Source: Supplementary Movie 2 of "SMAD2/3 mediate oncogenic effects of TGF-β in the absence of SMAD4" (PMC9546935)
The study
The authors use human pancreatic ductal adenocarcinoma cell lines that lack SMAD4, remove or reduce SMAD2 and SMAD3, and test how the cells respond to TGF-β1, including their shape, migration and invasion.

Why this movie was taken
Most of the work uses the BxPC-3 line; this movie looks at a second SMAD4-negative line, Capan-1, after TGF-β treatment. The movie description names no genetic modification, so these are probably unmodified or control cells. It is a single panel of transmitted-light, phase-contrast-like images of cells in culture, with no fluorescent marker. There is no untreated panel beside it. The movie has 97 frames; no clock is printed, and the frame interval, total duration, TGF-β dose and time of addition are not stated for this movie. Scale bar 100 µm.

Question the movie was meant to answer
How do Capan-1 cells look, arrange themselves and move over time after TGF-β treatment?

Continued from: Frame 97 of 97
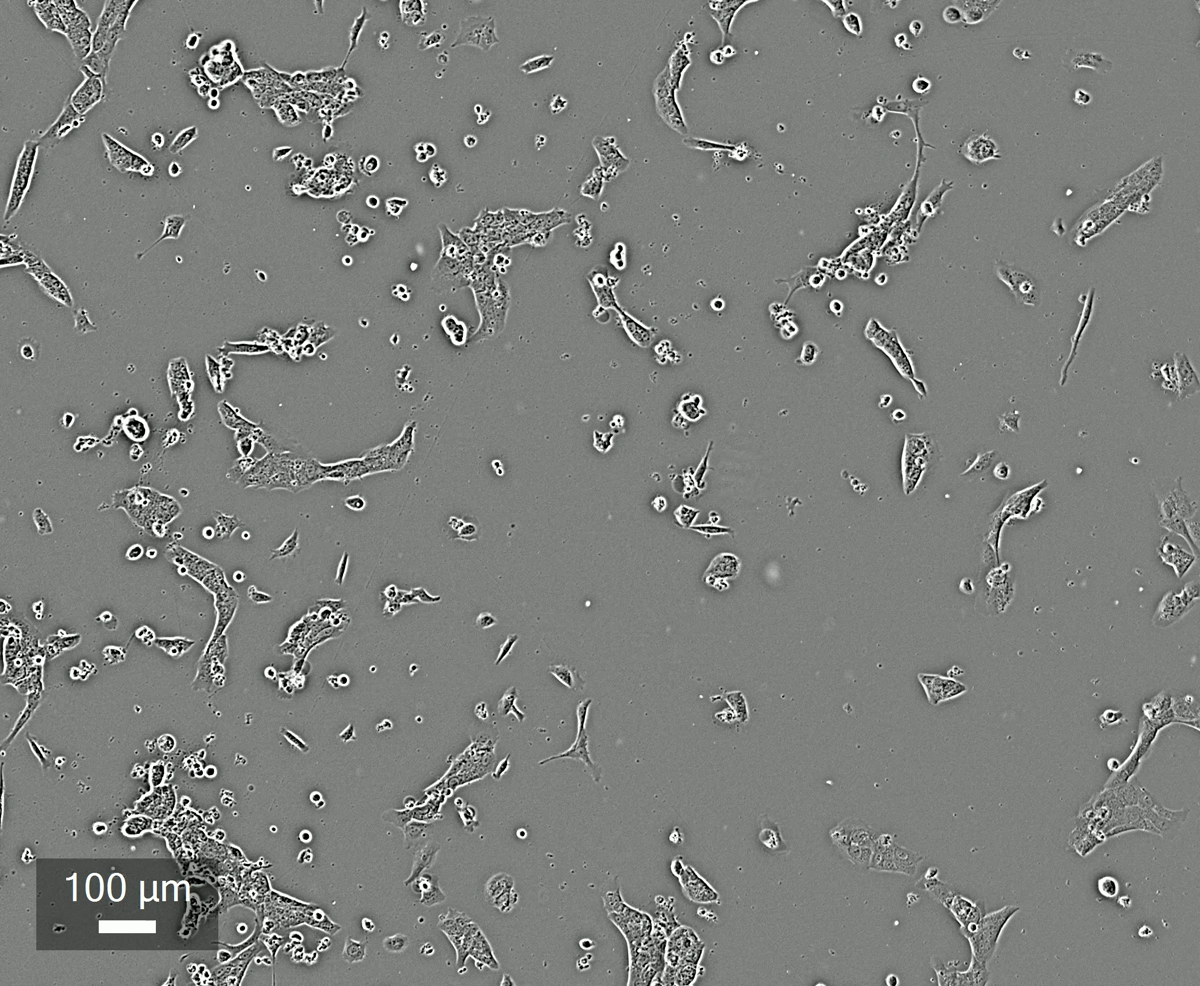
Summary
Capan-1 is a SMAD4-deficient pancreatic cancer line whose behaviour here reflects a contest between cell–cell adhesion and cell traction. Probably cadherin junctions hold cells together while actomyosin, pulling through substrate adhesions, strains those junctions; none of these was labelled. At frame 1 the cells were sparse, many of them rounded. By frames 7–33 they had flattened and fused into smooth-edged epithelial islands. The island left of centre nearly doubled in area between frames 20 and 40 without absorbing another island, so division probably contributed. From about frame 33 groups stretched into arms, the first cells were drawn off these by frames 35–37, and holes and branched chains had appeared by frame 45. Bridges broke from about frame 47, and by frame 65 tearing was widespread. The number of separate pieces was lowest near frame 55 and had doubled by frame 83, leaving cohesive fragments, spindle-shaped singles and rounded bodies. Cell-covered area rose from 12% of the field to almost 40% near frames 61–71, then fell to 31%. Broken edges kept finding new partners, but many links, old and new, failed within a few frames. Real durations are unknown.

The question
The movie partly answers it. It shows clearly how these cells look and move: cohesive islands dominate to about frame 33, stretched networks appear by frame 45, and fragments with elongated singles are common in frames 71, 83 and 97. Movement is mostly collective remodelling and partner exchange, with local single-cell release rather than complete scattering, which broadly fits the supplement's description of collective migration. It resembles a partial epithelial–mesenchymal state, but shape alone cannot establish one. In the paper's TGF-β-treated BxPC-3 movie, sheets keep merging and cover grows steadily from 21% to 49%, so late fragmentation is not common to both lines. Neither movie has an untreated panel, and the dose and addition time are unstated, so TGF-β cannot be shown to cause the change. Spindles at frame 1 and the early spreading need no TGF-β explanation.

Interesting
First, islands broke up only after growing. This could reflect slow TGF-β-induced transcription, or traction rising with island size. Physical disturbance is a third possibility: loose particles became restless from frames 20, 43 and 67 in both movies, close to the times of some bunching, holes and splits. It cannot be the whole cause, since BxPC-3 sheets stayed joined. The near-regular spacing suggests daily handling, which would make frames about an hour apart, but that is a guess. Staggered TGF-β addition to size-matched micropatterned islands, left undisturbed and with untreated controls, would separate these.

Second, links usually failed at narrow necks, while detached edges could still join other groups. Adhesion may be weakened or short-lived rather than lost. I am confident of the behaviour, less of the mechanism. E-cadherin and actin imaging with traction measurements, plus myosin inhibition, would test it, and SMAD2/3 depletion or ERK, p38 or ROCK inhibitors could identify the route.

Third, small rounded bodies rose abruptly, from about 90 to about 165 between frames 66 and 71, and stayed numerous. Because the rise began with the third disturbance, some may have been carried in or shaken loose rather than produced by torn groups. They could be dying, dividing or detached living cells, and death could itself open gaps. Live caspase and membrane-integrity reporters with a histone marker would distinguish them and show whether death precedes tearing.

